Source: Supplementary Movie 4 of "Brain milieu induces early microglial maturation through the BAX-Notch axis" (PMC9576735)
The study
The authors study how the surroundings in the embryonic brain influence the development of microglia, the brain's resident macrophages. They use a zebrafish mutant, bax cq55, which carries a point mutation in bax, a gene best known for promoting cell death.

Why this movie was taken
To record spontaneous neuronal calcium activity in living larvae at 3 days post-fertilization. Left panel: sibling control (sib); right panel: bax cq55 mutant. Both carry HuC:GCaMP6s, a calcium sensor expressed in neurons (green, brighter when calcium rises). Annexin V-Cy5 (magenta) was injected to label apoptotic cells; overlap of strong green and magenta can look whitish. Each panel shows the optic tectum region on one side of the midbrain, in a single confocal plane at about 30 µm depth. One frame every 5 s; the printed clock (h:min:s) runs from 00:00:00 to 00:16:35. Scale bar 20 µm.

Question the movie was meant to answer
What does calcium activity look like over time in the cells of each larva, and is it similar or different between the two genotypes?

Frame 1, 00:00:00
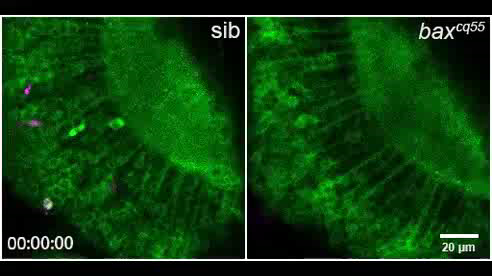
The optic tectum, the larva's main visual centre, is being filmed at an age when its circuits are still being wired. Neuronal cell bodies fill the granular region toward the midline and send neurites outward, seen here as fine radial strands, into the smooth, evenly labelled neuropil, where in zebrafish tectal dendrites meet incoming retinal axons. When neurons fire, calcium enters and GCaMP6s brightens, then dims over seconds as calcium is cleared. Developing tecta also normally lose some neurons to apoptosis; Annexin V binds phosphatidylserine exposed on dying cells, and such cells are known to attract microglia. Bax classically permeabilises mitochondria to trigger this death, but Bcl-2 family proteins can also affect calcium handling, so the movie tests whether the mutation alters neuronal calcium.

At the start, both tecta have a similar layout. In the sibling, a few Annexin V-positive bodies lie among the somata; one at the layer's edge is also strong in GCaMP, probably a dying neuron or its engulfed remains. Two compact bright profiles near the neuropil lack obvious Annexin V, so they may be active neurons or cells with sustained calcium elevation. The mutant shows moderately bright soma clusters and no clear Annexin V, consistent with reduced apoptosis, though this is one plane. A single frame cannot separate calcium transients from uneven sensor expression.

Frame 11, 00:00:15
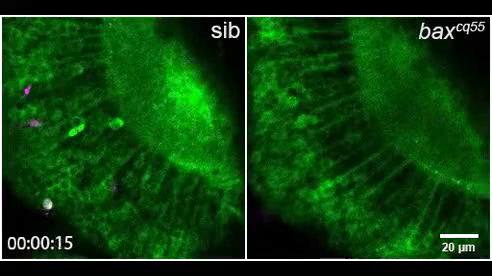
A patch of sibling neuropil has become active: GCaMP brightens along its outer, superficial side, modestly at 5 s, more clearly at 10 s and strongly by 15 s. The inner neuropil and most somata barely change, so a focus shift or overall brightening is unlikely. The superficial neuropil is where most retinal axons end in zebrafish, and HuC labels retinal ganglion cells as well as tectal neurons, so calcium could be rising in incoming axon terminals, tectal dendrites or both. Retinal waves occur at about 2.5-3.5 days in zebrafish and reach the tectum [PMC5025778], and would suit such a slow, regional build-up, though local tectal firing or a response to the laser light could also explain it.

The mutant's neuropil is active too, but earlier and more weakly: a thin band along most of its outer margin is bright in the first 5 s and gone by 10 s. The two larvae therefore differ in timing and strength here, and fifteen seconds cannot establish a genotype difference. The sibling's two compact bright cells stay bright, favouring sustained calcium or high sensor levels over brief transients. The Annexin V-labelled bodies stay put.

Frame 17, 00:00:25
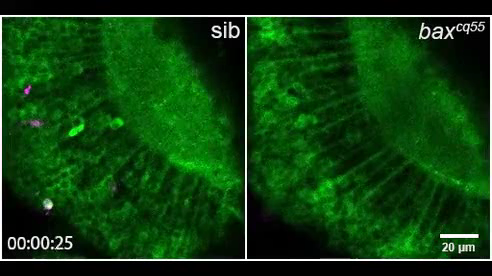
The sibling's calcium event is ending, and it seems to travel as it fades. By 20 s the patch that was strongest at 15 s has dimmed, while neuropil farther along the same superficial margin, away from the brightly labelled strip at its inner edge, has become brighter than before, so the centre of activity has moved by nearly 20 µm. By 25 s both are back near the surrounding level. A shifting active zone fits a retinal wave, because retinal axons map neighbouring retinal positions onto neighbouring tectal positions, though spread through local tectal circuits is also possible. The loss over 5-10 s suits calcium clearance plus GCaMP6s's slow decay.

In the mutant, a small part of the superficial neuropil brightens modestly at 25 s while the deeper neuropil stays dim. After the marginal band seen in the first 5 s, this is a second, smaller activation of the same layer, so bax mutant neuropil can also generate regional calcium activity. The sibling's two bright cells still show no clear decay, and the Annexin V-labelled bodies remain in place.

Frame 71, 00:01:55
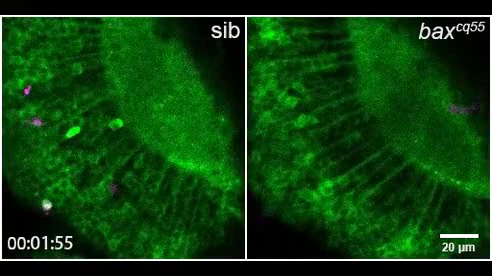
A tectal neuron beside the sibling neuropil switches off and then on again. Its soma is bright at 25 s, barely distinguishable by 40 s, still dim at 1:40, and bright in the same place at 1:55. Neighbouring cells stay in focus, so repeated firing with calcium clearance between episodes is more likely than movement out of the plane. Of the two bright cells, only the elongated one remains bright throughout, which could mean persistently high calcium, poor health or simply abundant sensor.

The sibling's superficial neuropil also fires a focal burst at 1:35, about 20 µm across, in which separate strands stand out, probably individual axon branches or dendrites. It is almost gone 5 s later, and the neuron beside the neuropil switches on only afterwards, at about 1:50. Weaker patches flicker at 0:45 and 1:00.

The mutant's superficial rise does not build into a larger event, and its neuropil stays quiet. From 40 s, faint Annexin V-labelled material appears at the superficial tectal margin and extends inward by several micrometres. It could be cargo in a migrating phagocyte, but no marker identifies the carrier, and drifting debris is possible. The sibling's labelled bodies hardly move.

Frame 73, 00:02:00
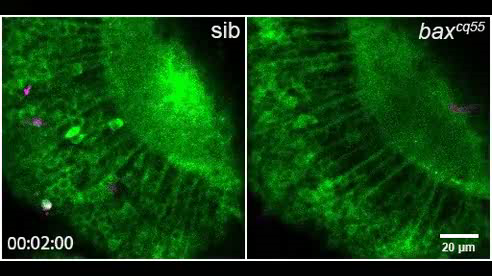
A second large calcium event ignites in the sibling's superficial neuropil. At 1:55 this zone was near the surrounding level; one 5 s frame later a patch about 20-30 µm across is intensely bright, with a weaker halo reaching deep into the neuropil. The first event took 10-15 s to build, so many terminals or dendrites here probably became active closer together. Recurrence in the same layer supports episodic retinal input, but local tectal bursting remains possible, and 5 s sampling hides where it began.

This time the cell-body layer joins in. A soma beside the elongated bright cell lights up as a ring, as expected because GCaMP6s is largely kept out of the nucleus, and around ten other somata and radial strands brighten in the same frame. The tissue does not shift measurably, so these are calcium rises, and their shared timing makes coincidence unlikely: tectal neurons are probably being driven by the same volley. Most somata still change little. The intermittently active neuron by the neuropil was already on and stays bright.

The mutant neuropil shows no comparable event, and its Annexin V-labelled material remains at the superficial margin.

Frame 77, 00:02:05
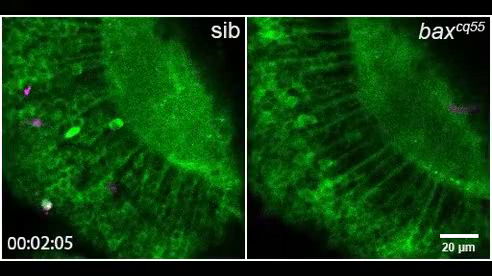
The sibling's second large calcium event collapses almost as abruptly as it began. Within one 5 s frame the intense superficial patch falls close to the surrounding level, leaving only a faint streak along its core. Because GCaMP6s itself takes seconds to dim, the underlying firing was probably a brief, synchronous burst that stopped soon after 2:00, with calcium then pumped out or taken into stores. Unlike the first event, no neighbouring patch lights up as this one fades, so a slowly travelling retinal wave fits less well here. A short volley of retinal input or a local tectal burst is more likely, though fast spread between frames would be missed.

The soma beside the elongated cell dims along with the neuropil, and most of the other somata and strands that lit up at 2:00 return to their earlier levels in the same frame. This shared on-and-off timing supports recruitment by the burst. The intermittently active neuron stays bright, so its activity outlasts this burst. The mutant neuropil still shows no comparable event.

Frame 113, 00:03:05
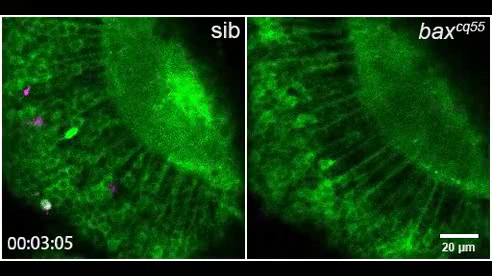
The sibling's superficial neuropil fires again: after looking near baseline at most times since 2:05, with faint patchy flickers around 2:25 and 2:35, it holds a large, intense patch of raised calcium at 3:05. The patch lies in broadly the same zone as before, and the deeper neuropil barely joins in. This return to one layer points to a shared, layer-specific drive, such as bursting retinal afferents, although a local tectal circuit could also reignite there. Far fewer somata join than at 2:00: one deep in the cell-body layer brightens modestly, and the one beside the elongated cell does not, so bursts recruit tectal cell bodies unreliably. The intermittently active neuron dims by 2:15, is lost into the background by 2:25 and stays silent during this burst.

In the mutant, one soma at the inner ends of the radial strands brightens by 3:05, probably a calcium rise in a single neuron, so bax mutant cells are not silent even though their neuropil stays quiet. Its Annexin V-labelled material fades over about 30 s, more likely leaving the focal plane than being digested so fast.

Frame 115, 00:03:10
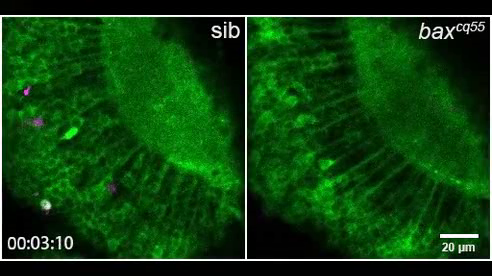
The sibling's third large neuropil burst ends within one 5 s frame: the intense superficial patch at 3:05 has fallen almost to the level of the surrounding neuropil by 3:10, leaving only a weak, diffuse excess in the superficial layer. The terminals or dendrites there probably stopped firing at or just after 3:05, because GCaMP6s needs seconds to dim even once calcium is being cleared. No neighbouring patch becomes strongly active as this one fades, so the ending resembles the second large burst rather than the shifting first event. The large peaks near 0:15, 2:00 and 3:05 are unevenly spaced, with smaller focal events between them, such as that at 1:35. This suits episodic spontaneous activity from the retina or a local tectal circuit better than a regular rhythm, though the events are few.

In the mutant, the bright soma at the inner ends of the radial strands stays bright, so its signal outlasts the sibling's burst without visible recruitment of its neuropil. The Annexin V-labelled bodies in the sibling stay in place.

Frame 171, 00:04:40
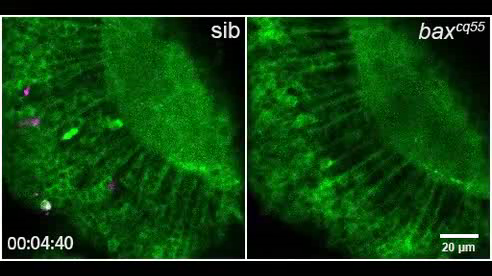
The sibling neuron beside the neuropil switches on again about 10 s after the burst at 3:05. Silent at 3:10, its soma brightens at 3:15-3:20, is lost into the background from 3:40 to 4:10, then is bright in the same place from 4:25 to 4:40. Delayed synaptic drive from a burst could start such an episode, but intrinsic bursting could too, and repeated recovery of calcium to a low level argues against a dying cell. The neighbouring elongated cell never dims, keeping sustained calcium or abundant sensor as its likeliest explanations.

The sibling's superficial neuropil fires a modest, patchy event at 4:05, about half as strong as the largest bursts and gone within 5-10 s; a soma in the cell-body layer brightens with it for 5-10 s. In the mutant, a small superficial patch is weakly bright around 3:30-3:40. Its soma at the inner ends of the radial strands fades after 3:10, brightens again at 4:10 and is weaker by 4:40, so bax mutant neurons can also raise and clear calcium repeatedly. The sibling's Annexin V-labelled bodies stay in place.

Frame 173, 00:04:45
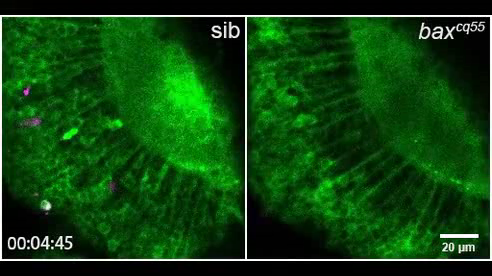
The sibling's superficial neuropil fires a fourth large burst. Within 5 s, calcium climbs from near baseline to an intense patch extending roughly 40 µm along the outer margin and over 20 µm deep, while the deepest neuropil barely changes. This abrupt onset resembles the second and third large bursts more than the slow first event, so many terminals or dendrites probably became active nearly together. The large peaks near 0:15, 2:00, 3:05 and 4:45 are about 65-105 s apart. Such irregular, minute-scale recurrence is compatible with spontaneous retinal bursts; waves in zebrafish bipolar cells recur about every 105-130 s on average [PMC5025778]. A local tectal circuit that reignites after a recovery period could behave the same way.

The intermittently active neuron was already on and does not brighten with the burst. A few other somata do rise modestly in the same frame, including the one beside the elongated cell that lit up at 2:00, so the burst again recruits a sparse set of tectal neurons.

The mutant neuropil shows no counterpart, and its soma at the inner ends of the strands keeps fading. With one larva per genotype, this remains only a suggestive difference.

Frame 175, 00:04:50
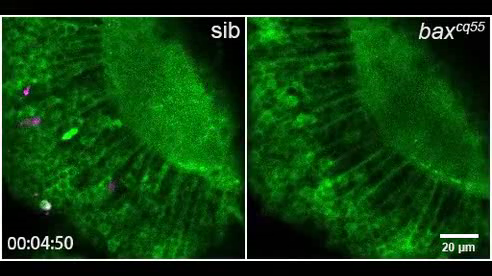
The sibling's fourth large neuropil burst ends as fast as the second and third. Within one 5 s frame the intense superficial patch is gone, leaving a weak, diffuse excess over the superficial half of the neuropil. Three large bursts have now collapsed this way, so brief synchronous firing that quickly shuts itself off looks typical here, and the slower, shifting first event looks like the exception. Synaptic depression or inhibition could end each burst, but the movie cannot tell these apart. No neighbouring patch becomes intense, so a slowly travelling wave is again not supported.

The intermittently active neuron beside the neuropil dims in the same frame, from bright to only slightly above its surroundings. Because it was already on at 4:25, the burst did not start its activity; the shared offset may be chance, or a common inhibitory input could have silenced both. The elongated cell stays bright.

The mutant neuropil stays quiet, and its somata barely change.

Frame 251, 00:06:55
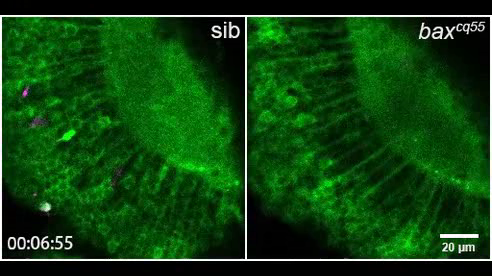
Both tecta fire in this interval. The sibling's superficial neuropil produces another large burst at 6:40: from near baseline, calcium rises within 5 s over a patch about 35 µm long and 25 µm deep on the outer margin, and most of it is gone by 6:45. Weaker events precede it at 5:35 and 6:00, in different parts of the same layer. The bax mutant's superficial neuropil is active at 5:10, when a patchy band brightens along its outer margin, and again at 6:10, in a rounder and slightly stronger patch; each fades within 5 s. The mutant layer can therefore be recruited repeatedly, though less intensely than the sibling's.

The sibling's intermittent neuron is silent by 5:10, on from 5:45 and fading by 6:10, and stays off during the 6:40 burst. At 6:55 a ring-shaped soma just deeper is brighter, probably a neighbour. The mutant's soma at the inner ends of the strands falls silent by 5:40.

The Annexin V-labelled body near the sibling's radial strands, compact until 5:50, stretches toward the neuropil from about 6:10, along a dark, sensor-free gap. Cargo inside an unlabelled phagocyte changing shape would fit, but the remains could be breaking up. The elongated bright cell now shows a tapered end, perhaps a process entering the plane.

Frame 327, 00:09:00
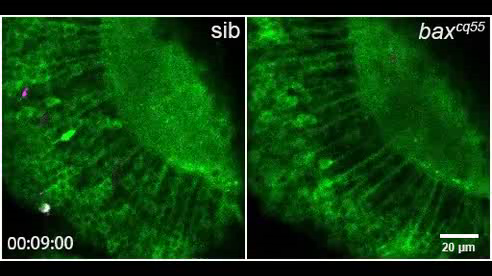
The bax mutant's superficial neuropil is active again, in modest repeated episodes. Calcium rises in a band along its outer margin at 7:15 and fades within 5 s. At 8:00 a smaller patch brightens, and 5 s later the activity lies about 20 µm farther along the margin, so this event shifts as it proceeds, much like the sibling's first one. A retinal wave crossing the retinotopic map could do this, as could local spread. The mutant soma at the inner ends of the radial strands is repeatedly active, most strongly from about 8:20.

The sibling neuropil is quiet for almost two minutes after 6:55, then fires at 8:55 in two or three separate spots within a band on the outer margin, about half as strong as its largest bursts and fading at 9:00. The soma beside it stays on, with flicker, from 7:00 to 8:05, pauses, and is on again from 8:40, so it was already active when this burst began.

Faint Annexin V-labelled material lies within the mutant neuropil, clearest from about 8:00, so some dying-cell debris is probably present despite the mutation. In the sibling, a diffuse labelled body among the deep somata loses most of its label by 7:30, and the stretched body fades, perhaps because both leave the plane; the two strongest bodies persist.

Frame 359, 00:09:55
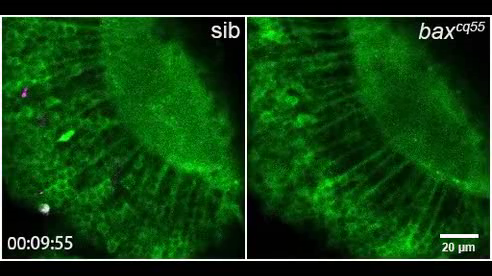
The bax mutant's superficial neuropil produces its strongest event so far, and it spreads along the margin. At 9:10 calcium is high in a patch about 20 µm across near one end of the neuropil. At 9:15 the active zone has grown into a band up to 70 µm long, with its centre about 20 µm farther along; by 9:20 only a modest signal remains there, and by 9:30 the layer is near baseline. This takes 10-15 s, as the sibling's first, shifting event did, so mutant circuits can also support large, apparently travelling activity. A retinal wave sweeping across the retinotopic map would fit, and spread through local tectal connections would too. Sampled mutant events at 5:10, 6:10, 7:15, 8:00 and 9:10 are about a minute apart. The sibling shows no strong burst here, so its own rate also varies.

The mutant soma at the inner ends of the radial strands stays bright through 9:20, then fades over the next 20 s, completing another rise and recovery. The sibling soma beside the neuropil falls silent by 9:55, while the elongated cell stays bright.

The mutant's faint Annexin V-labelled material is nearly gone by 9:30, probably because it left the plane.

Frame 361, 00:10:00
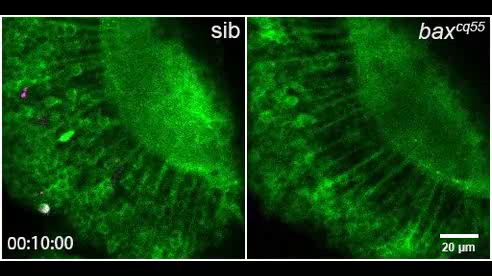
The sibling's superficial neuropil fires strongly again, its largest burst since 4:45 and the first strong one since 6:40. Within 5 s, calcium rises from near baseline along roughly 45 µm of the outer margin, most intensely in the middle, with a weaker halo reaching inward and little change in the deepest neuropil. The abrupt onset in the same layer matches most of the earlier large bursts, so many retinal terminals or tectal dendrites probably became active nearly together. After weaker events such as that at 8:55, the circuit has kept its capacity for large ones.

A soma in the cell-body layer doubles its calcium signal in this frame, and one or two others rise slightly, while the tissue does not shift measurably. The same soma also brightened with the modest events at 4:05, 5:35 and 6:00, so it may be a tectal neuron often driven by this layer; most other somata change little.

The mutant neuropil stays quiet, so the two larvae do not fire in step. The sibling's main Annexin V-labelled bodies remain in place.

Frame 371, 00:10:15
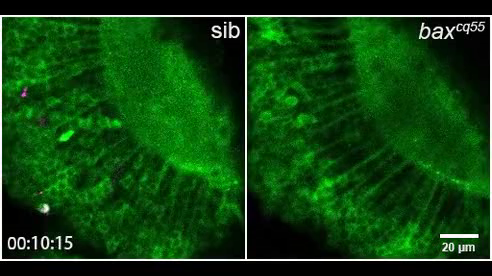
The sibling's large neuropil burst ends within one 5 s frame, but a smaller one soon follows. By 10:05 calcium in the superficial layer is close to the surrounding level; at 10:10 it rises again in a patch centred about 15 µm along the margin from the first, then falls by 10:15. Just over half of the second patch had also been strongly active at 10:00, so part of this layer can fire again within about 10 s, and any depression or inhibition that ends a burst does not silence it fully. The near-baseline gap fits a second volley better than a smoothly travelling wave, although movement between frames could be missed. A fine bright strand runs inward from the patch at 10:10, perhaps a tectal neurite sharing the activity, though an axon is equally possible. The soma recruited at 10:00 stays bright through both bursts, and a second one lights up at 10:10.

At 10:15 the intermittent soma beside the neuropil switches back on as the patch fades. It has also switched on 10-20 s after the bursts at 1:35, 3:05 and 6:40, but other episodes lack a burst just before them, so delayed recruitment is possible and unproven.

The mutant's neuropil stays quiet, and the sibling's Annexin V-labelled bodies stay in place.

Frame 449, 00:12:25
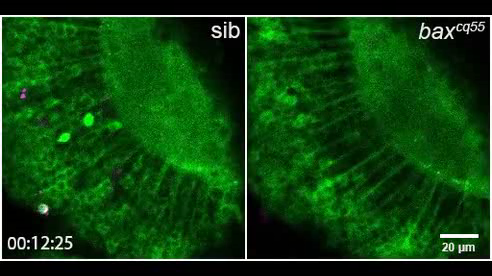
A sibling tectal neuron between the elongated cell and the intermittent soma undergoes a large calcium rise. Only a weak, patchy profile marks its position through 11:40; the soma then brightens over about 20 s, is intense by 12:00 and stays so at 12:25. This looks like a prolonged burst or sustained calcium load, though the elongated cell shortens from about 8.5 to 6 µm over the same minutes, so a slight focus change may contribute. The signal fills the soma instead of forming a ring, which may be saturation or sensor entering the nucleus, a known sign of calcium-overloaded, injured neurons [PMC11232372]. It carries no visible Annexin V itself, but a faint Annexin V-labelled streak is present from about 12:00 some 15 µm away, toward the neuropil, beside a dark, sensor-free gap that an unlabelled phagocyte could occupy.

The intermittent neuron falls silent by 11:00, is strongly active at 12:05 and weaker by 12:25, so it decays separately from its neighbour.

In the mutant, the superficial neuropil fires modestly at 10:55, in a patch with a finger reaching inward, and more weakly at 11:35 and 12:15. Its soma at the inner ends of the strands is active from 10:50 to about 11:35, and a second soma brightens from 11:05 to 11:40. The sibling neuropil shows no strong burst after 10:20.

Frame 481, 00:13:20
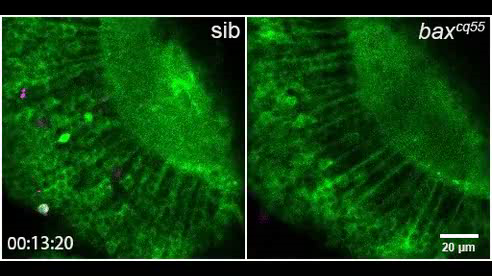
The sibling's superficial neuropil fires again, in a more focal event than its largest bursts. It is near baseline at 13:10, but by 13:20 an intense core about 10 µm across lies within a weaker band along the outer margin. Fine strands at its edge suggest individual axon branches or dendrites are active, so each event seems to recruit a different share of the same layer.

The intensely bright sibling soma rounds up from about 7 to 5 µm by 12:50, stays bright through 13:10, then clearly dims by 13:20. Dimming fits calcium clearance after a prolonged load. Rounding could mean shrinkage of a dying cell or drift out of the plane; it carries no visible Annexin V, so death remains unproven. The intermittent neuron fades by 12:35 and stays weak, so the two decay separately.

In the mutant, a soma at the inner ends of the strands brightens at 13:00 and is dim by 13:10, a faster recovery than its earlier episodes. Its neuropil shows no strong burst at the times compared.

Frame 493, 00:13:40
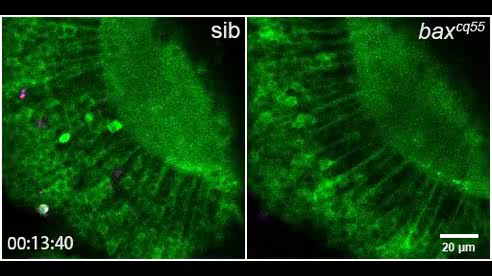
The sibling's focal neuropil burst shuts off within one 5 s frame, and the intermittent neuron beside the neuropil then restarts. By 13:25 the intense core and its fine strands are gone. The neuron, still silent then, brightens at 13:30, first on its neuropil-facing side, and fills out by 13:35-13:40. This build-up over 5-10 s suits repeated spiking that loads GCaMP6s faster than calcium is cleared. It has now switched on 10-20 s after five of the clearer bursts (1:35, 3:05, 6:40, 10:00 and 13:20), so delayed recruitment or release from inhibition is possible. Its onsets near 8:40 and 11:55 had no such burst before them, however, and they recur every 65-100 s, so a slow rhythm of its own remains at least as likely.

The rounded soma nearby keeps dimming while holding its place, consistent with slow calcium clearance. It still shows no visible Annexin V, so neither recovery nor death is established.

The mutant's superficial neuropil brightens only faintly and patchily around 13:35, too little to call a burst. A small soma beside its radial strands, also active at 11:05-11:40, is bright from 13:25 and still so at 13:40, another reversible single-cell calcium rise.

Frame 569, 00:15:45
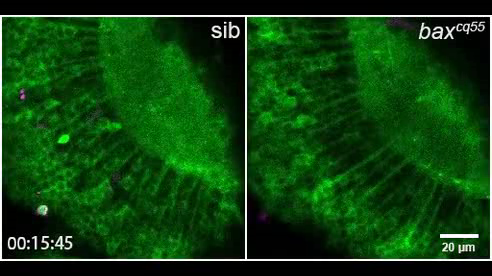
The bax mutant's superficial neuropil fires twice in this interval. At 14:35 a compact patch about 35 µm long on the outer margin is bright, and 5 s later it has largely faded. At 15:45 calcium is high in a patch about 15-20 µm across, with a finger reaching inward, while fine strands brighten elsewhere in the neuropil, probably active axons or dendrites. This supports recurrent activation of the same layer in both genotypes; the sibling has no clear large burst here. A mutant soma at the inner ends of the strands is repeatedly bright from 14:05 to 15:05 and dim by 15:25.

The sibling's rounded soma fades into the background by 14:30. The faint Annexin V-labelled material that lay about 15 µm away while the soma was bright now lies within about 6 µm of it, in the same sensor-free gap. A phagocyte bringing older cargo toward the cell would fit this approach better than label arising on the cell itself, but weak label and one plane cannot decide whether the cell died. The intermittent neuron is off by 14:20, on from 15:05 and dimmer by 15:45.

Faint Annexin V-labelled material also appears at the mutant's superficial margin from about 14:00, and a small labelled spot sits at the edge facing the midline, so some apoptotic debris remains there.

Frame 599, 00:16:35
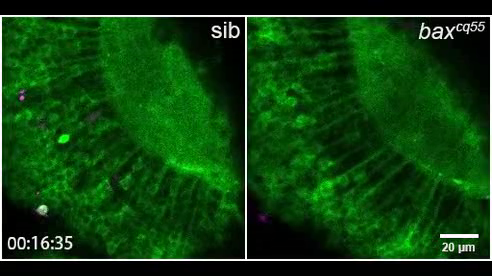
The bax mutant's neuropil event subsides and then partly returns. By 15:55 the superficial patch and its inward finger have lost most of their calcium signal. A modest band rises again along the same margin at 16:25 and is weak by 16:35, so this layer can be re-recruited within about 40 s. The mutant soma at the inner ends of the radial strands, active many times before, shows another clear transient: dim at 15:45, bright from 15:50 to 16:15, then lost by 16:25. This fast rise and later recovery suit a burst of spikes followed by calcium clearance. A second mutant soma is bright from about 16:10.

The sibling's intermittent neuron is off by 15:55 and stays off, its neuropil shows no clear burst, and the elongated cell never dims. Its main Annexin V-labelled bodies remain, and the faint material near the vanished soma now sits within a few micrometres of that cell's position.

Over the whole movie, both genotypes show recurrent superficial neuropil events and reversible single-neuron transients. The sibling's largest bursts were stronger and wider, and many more of its somata became active, but one larva and one plane each cannot attribute that to bax.

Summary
The tectal circuits alternate between brief activation of the superficial neuropil and firing by scattered neurons. Retinal axons meet tectal dendrites in this layer, so spontaneous retinal input or local tectal bursting could drive it. HuC labels both sides, so the source stays open.

In the sibling, a slower, shifting event (0:05-0:20) was followed by large bursts at 2:00, 3:05, 4:45, 6:40 and 10:00, a repeat at 10:10, and smaller ones at 1:35, 4:05, 6:00, 8:55 and 13:20. Most collapsed within 5-10 s, suggesting short, synchronous volleys. The 2:00 burst also lit about ten somata and strands; other bursts recruited few. One neuron beside the neuropil switched on every 65-100 s. Another became intensely bright by 12:00, rounded by 12:50 and was lost by 14:30.

The bax mutant's superficial neuropil fired in the first 5 s and at 5:10, 6:10, 7:15, 8:00, 9:10-9:15, 10:55, 14:35, 15:45 and 16:25. One soma rose and recovered many times and a second a few times. Annexin V-labelled bodies persisted in the sibling; the mutant showed mostly faint, transient material, plus a small spot at its midline-facing edge late on.

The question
The movie answers this partly. Both larvae show the same kinds of activity: irregular, minute-scale superficial neuropil events and reversible single-cell transients. They differ in strength and in how many cells take part. The sibling's largest bursts covered about 900-1,600 µm² (0:15, 2:00, 3:05, 4:45, 6:40, 10:00); most mutant events covered 300-650 µm² and only 9:15 reached about 900. The number of clear neuropil events was similar, about ten each. In the cell-body layer about a dozen sibling sites showed strong transients, against two to four in the mutant, and only the sibling had intensely bright, saturating neurons. Somatic calcium therefore looks sparser and weaker in this mutant larva. One larva and one plane per genotype, with a somewhat dimmer mutant panel, cannot show that bax causes it. Other movies of the study lean the same way: a vehicle-treated larva without the mutation has several very bright somata and neuropil events, while the control panel of the bax uncaging movie has little of either, though display settings differ.

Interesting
First, the sibling event at 0:15-0:20 and the mutant events at 8:00-8:05 and 9:10-9:15 each shifted about 20 µm along the margin in 5 s, in the same direction on the displayed tecta. Retinal waves at this age reach the tectum and start at its anterior neuropil [PMC5025778], so a travelling retinal wave is a moderate guess. Imaging retina and tectum together at higher speed, then removing the eye, would test it.

Second, the sibling soma that brightened at 12:00, rounded and vanished may have died after calcium overload. Faint Annexin V-labelled material lay about 15 µm away while it was bright and came within a few micrometres afterwards, beside a sensor-free gap, which suits an approaching phagocyte. Confidence is low, because the cell could have left the plane. Volumetric imaging with a caspase reporter and microglial label would decide.

Third, the neuron beside the sibling neuropil cycled on and off about ten times, five times switching on 10-20 s after a clear burst. Burst-triggered drive and a slow intrinsic rhythm both fit; the timing evidence for a link is weak. Blocking glutamate receptors while imaging it would separate them.

